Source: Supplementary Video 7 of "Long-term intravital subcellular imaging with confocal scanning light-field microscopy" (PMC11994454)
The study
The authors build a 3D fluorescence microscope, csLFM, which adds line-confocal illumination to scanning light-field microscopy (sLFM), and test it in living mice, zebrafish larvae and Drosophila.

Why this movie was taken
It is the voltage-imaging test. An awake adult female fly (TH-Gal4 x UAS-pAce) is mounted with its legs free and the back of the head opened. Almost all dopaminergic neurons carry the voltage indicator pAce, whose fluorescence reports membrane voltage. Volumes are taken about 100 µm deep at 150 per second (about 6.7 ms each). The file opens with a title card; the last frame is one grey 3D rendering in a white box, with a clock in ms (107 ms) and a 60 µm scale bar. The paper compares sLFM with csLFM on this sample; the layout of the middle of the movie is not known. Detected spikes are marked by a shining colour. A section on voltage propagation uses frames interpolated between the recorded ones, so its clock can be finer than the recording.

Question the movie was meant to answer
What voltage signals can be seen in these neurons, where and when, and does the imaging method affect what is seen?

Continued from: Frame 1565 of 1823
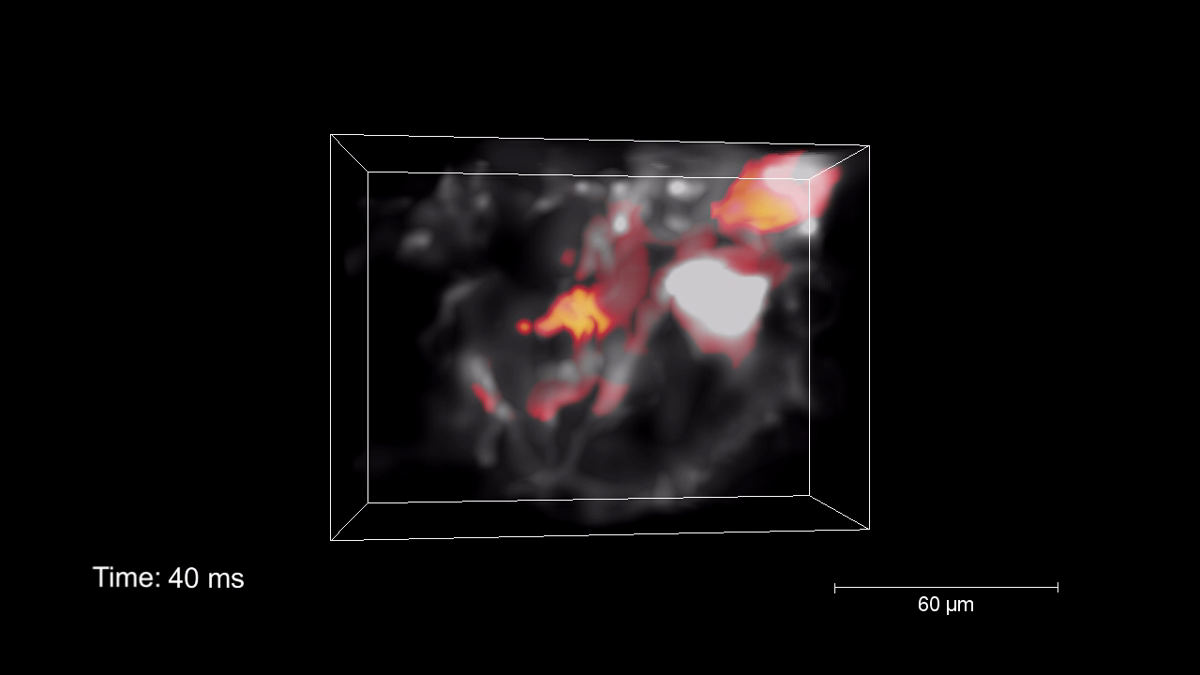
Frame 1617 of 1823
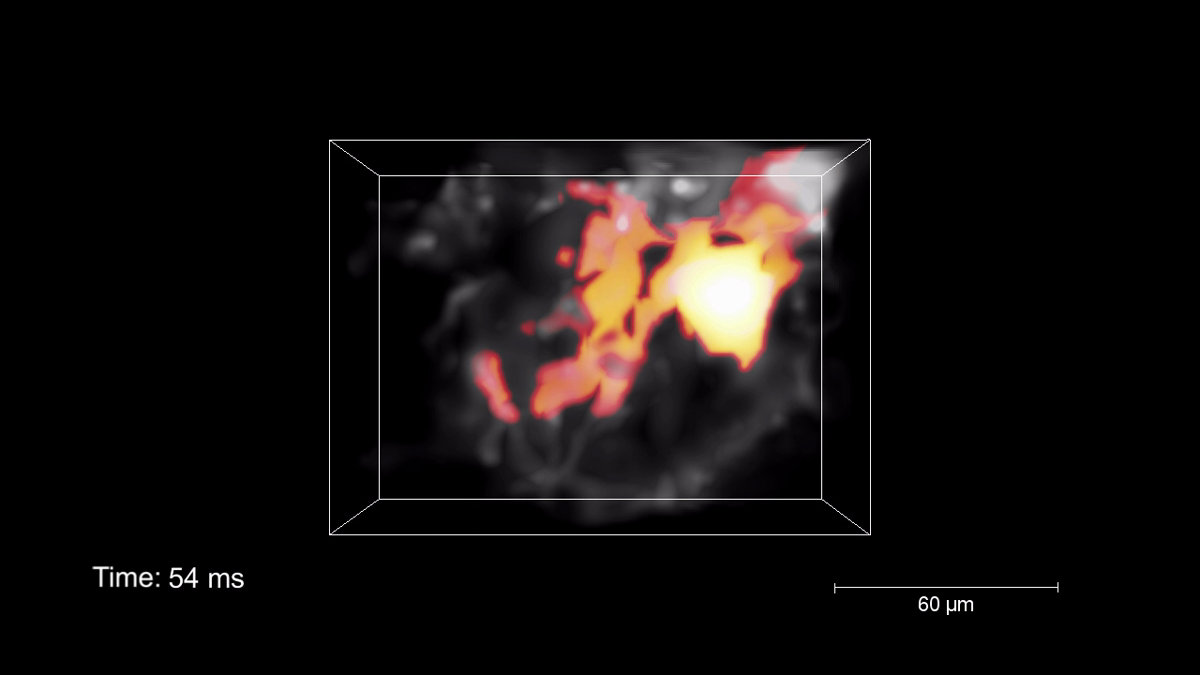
The dopaminergic network shifts its strongest depolarization from the early sites to the compact mass. Between 40 and 54 ms the mass goes from a marked rim to a filled interior, its upper outer edge intensifying first, while the midline-side tip of the first neurite site and much of the outer-corner neighbour fade. A single shared rise crossing threshold at different times would not make early sites fall as late ones grow, so that alternative weakens and staggered firing gains support.

Neurites above and below the starting site strengthen, as does the upper straight process, leaving marked membrane continuous with the mass. This fits spread or relay, but the process brightens roughly together with the mass, and the lower V stays unmarked, giving no support to it as the route.

If the mass contains somata, passive filtering could also delay their rise. Its intensity may partly reflect abundant pAce, if marks show absolute change. Interior filling weakens a rim-motion artefact. Only about two recording intervals underlie this smooth change.

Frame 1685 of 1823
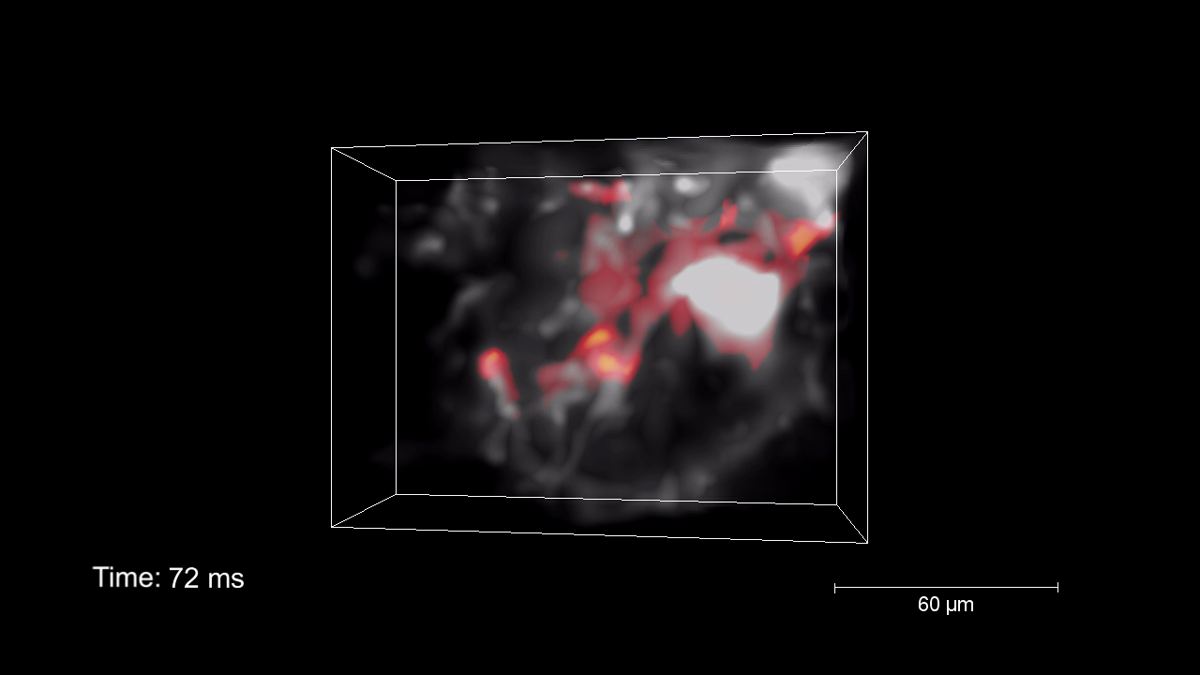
The boxed territory now repolarizes, but not everywhere at once. Its widespread depolarization holds nearly steady until about 60 ms, while the outer-corner neighbour's last marks fade. The compact mass then drops sharply, losing its strong interior marking by 69 to 72 ms. As it falls, a small site where the lower straight process meets the branching neurites peaks, at about 62 to 65 ms, and stays among the strongest at 72 ms, along with a spot near the outer corner and one at a midline-side tip.

Membrane here probably returns to rest as sodium channels inactivate, potassium channels open and input ends, while a few neurites fire late or receive separate drive. Passive filtering into somata now explains the mass less well, since it should have prolonged the mass's decay. The late site argues against a one-way neurite-to-mass wave, and no peak visibly travels along the straight process.

About 50 ms of activity fits bursts or slow depolarization, though fewer than three volumes cover this decline. The bright anatomy may hide weak residual marks in the mass's core.

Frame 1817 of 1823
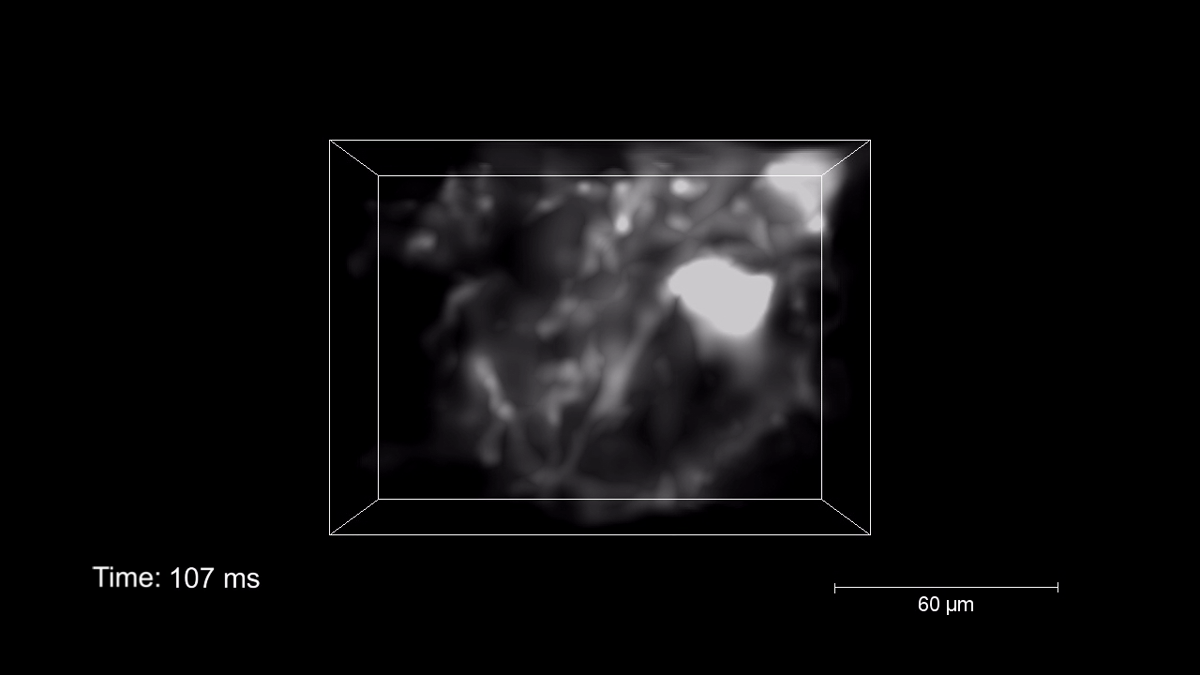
The boxed territory finishes repolarizing, its broad depolarization collapsing before a few neurite sites do. Between 72 and 77 ms, detection around the compact mass, along the upper straight process and in the neurites above almost disappears. The junction of the straight process with the branching neurites, the midline-side tip and the spot near the outer corner persist, fade in place by about 84 ms and are gone by 90 ms. Everything then stays unmarked to 107 ms.

These last sites were already the strongest, so they may simply take longer to fall below detection threshold; that weakens my suggestion of separate drive. None moves along a process, so the ending gives no sign of a travelling spike.

The episode lasted about 70 ms, longer than I estimated and longer than a typical single spike, which favours bursts or slow depolarization. Only two or three recorded volumes cover the fade, so its smoothness is probably interpolation. Unmarked membrane could also be hyperpolarized or weakly active, and sLFM was not compared here.

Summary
Dopaminergic neurons expressing pAce form two lateral territories and a midline arch. Depolarization brightens the indicator, and detected events are marked over still anatomy. Clock values below are read as seconds:sixtieths.

In csLFM, activity came in brief bouts with changing members. The compact mass was the most active site: it filled about three times per second, at irregular intervals of roughly 0.1 to 0.6 s, with no pause longer than about half a second. Roughly half the time it was marked, neither the opposite territory nor the arch was. Wider episodes joined both territories and the arch (0:47, 1:56, 5:23, 16:20) or mainly neurites on both sides (2:37), and the arch was sometimes marked with the mass clear (4:52, 7:23, 10:44, 11:53). Some input is therefore probably shared and some local. The order varied: the mass led the neurites at 1:53, whereas neurites led the mass by about 50 ms at 7:07.

In the magnified episode, neurites were marked at 17 ms, the outer corner from about 23 ms, the mass's rim from about 35 ms and its interior by 54 ms. The mass fell by about 70 ms and the last neurite sites were gone by 90 ms. This suggests bursts or slow depolarization rather than one travelling spike.

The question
The movie answers this partly. It shows where and when csLFM detects voltage events: local and bilateral bouts (frames 149 to 1337) and one staggered sequence within a territory (frames 1565 to 1817). It does not resolve single spikes or prove propagation, because interpolation adds no real timing and movement may contribute at bright borders.

The method clearly affects the anatomy: haze veils neurites in sLFM (frame 37). It probably affects detection too. In frames sampled about every 50 ms, clear marks appear in the mass-bearing territory in more than half of the csLFM frames but about 3% of the sLFM frames. sLFM's strong marks on the mass (1:26, 4:55, 5:17, 9:02, 13:06) do not coincide with csLFM bouts more than chance. The two modes use different illumination and were probably recorded separately, so individual events cannot be called missed. No traces or detection thresholds are shown.

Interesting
1. The compact mass is active both alone and in wider episodes, so it may combine private and shared drive. It has no obvious mirror partner, although fly dopaminergic clusters are bilaterally symmetric (PMC3206411); tilt, a dense arbor or non-neuronal tissue could explain that. Its roughly three-per-second bouts could also include rhythmic movement. I am moderately confident of the pattern, less so of its cause. Split-GAL4 lines labelling its cells, with paired electrical recordings and tracking of leg, feeding and heart movement, could separate these.

2. In the magnified episode neurites were marked about 20 ms before the mass, and the distant outer corner joined early without marked tissue between; other bouts ran in a different order. This could mean synaptic relay or staggered bursts. Confidence is low to moderate. Kilohertz voltage imaging of sparsely labelled neurons, before and after synaptic block, would test it; a voltage-insensitive fluorophore would control for movement.

3. The mass's upper outer edge is repeatedly marked alone, sometimes about 50 ms before the whole mass fills (9:38). It may be an excitable neurite or subgroup, or a motion-prone border. Confidence is low. Single-cell labelling with patch recording there, plus a voltage-insensitive reference signal, would decide.

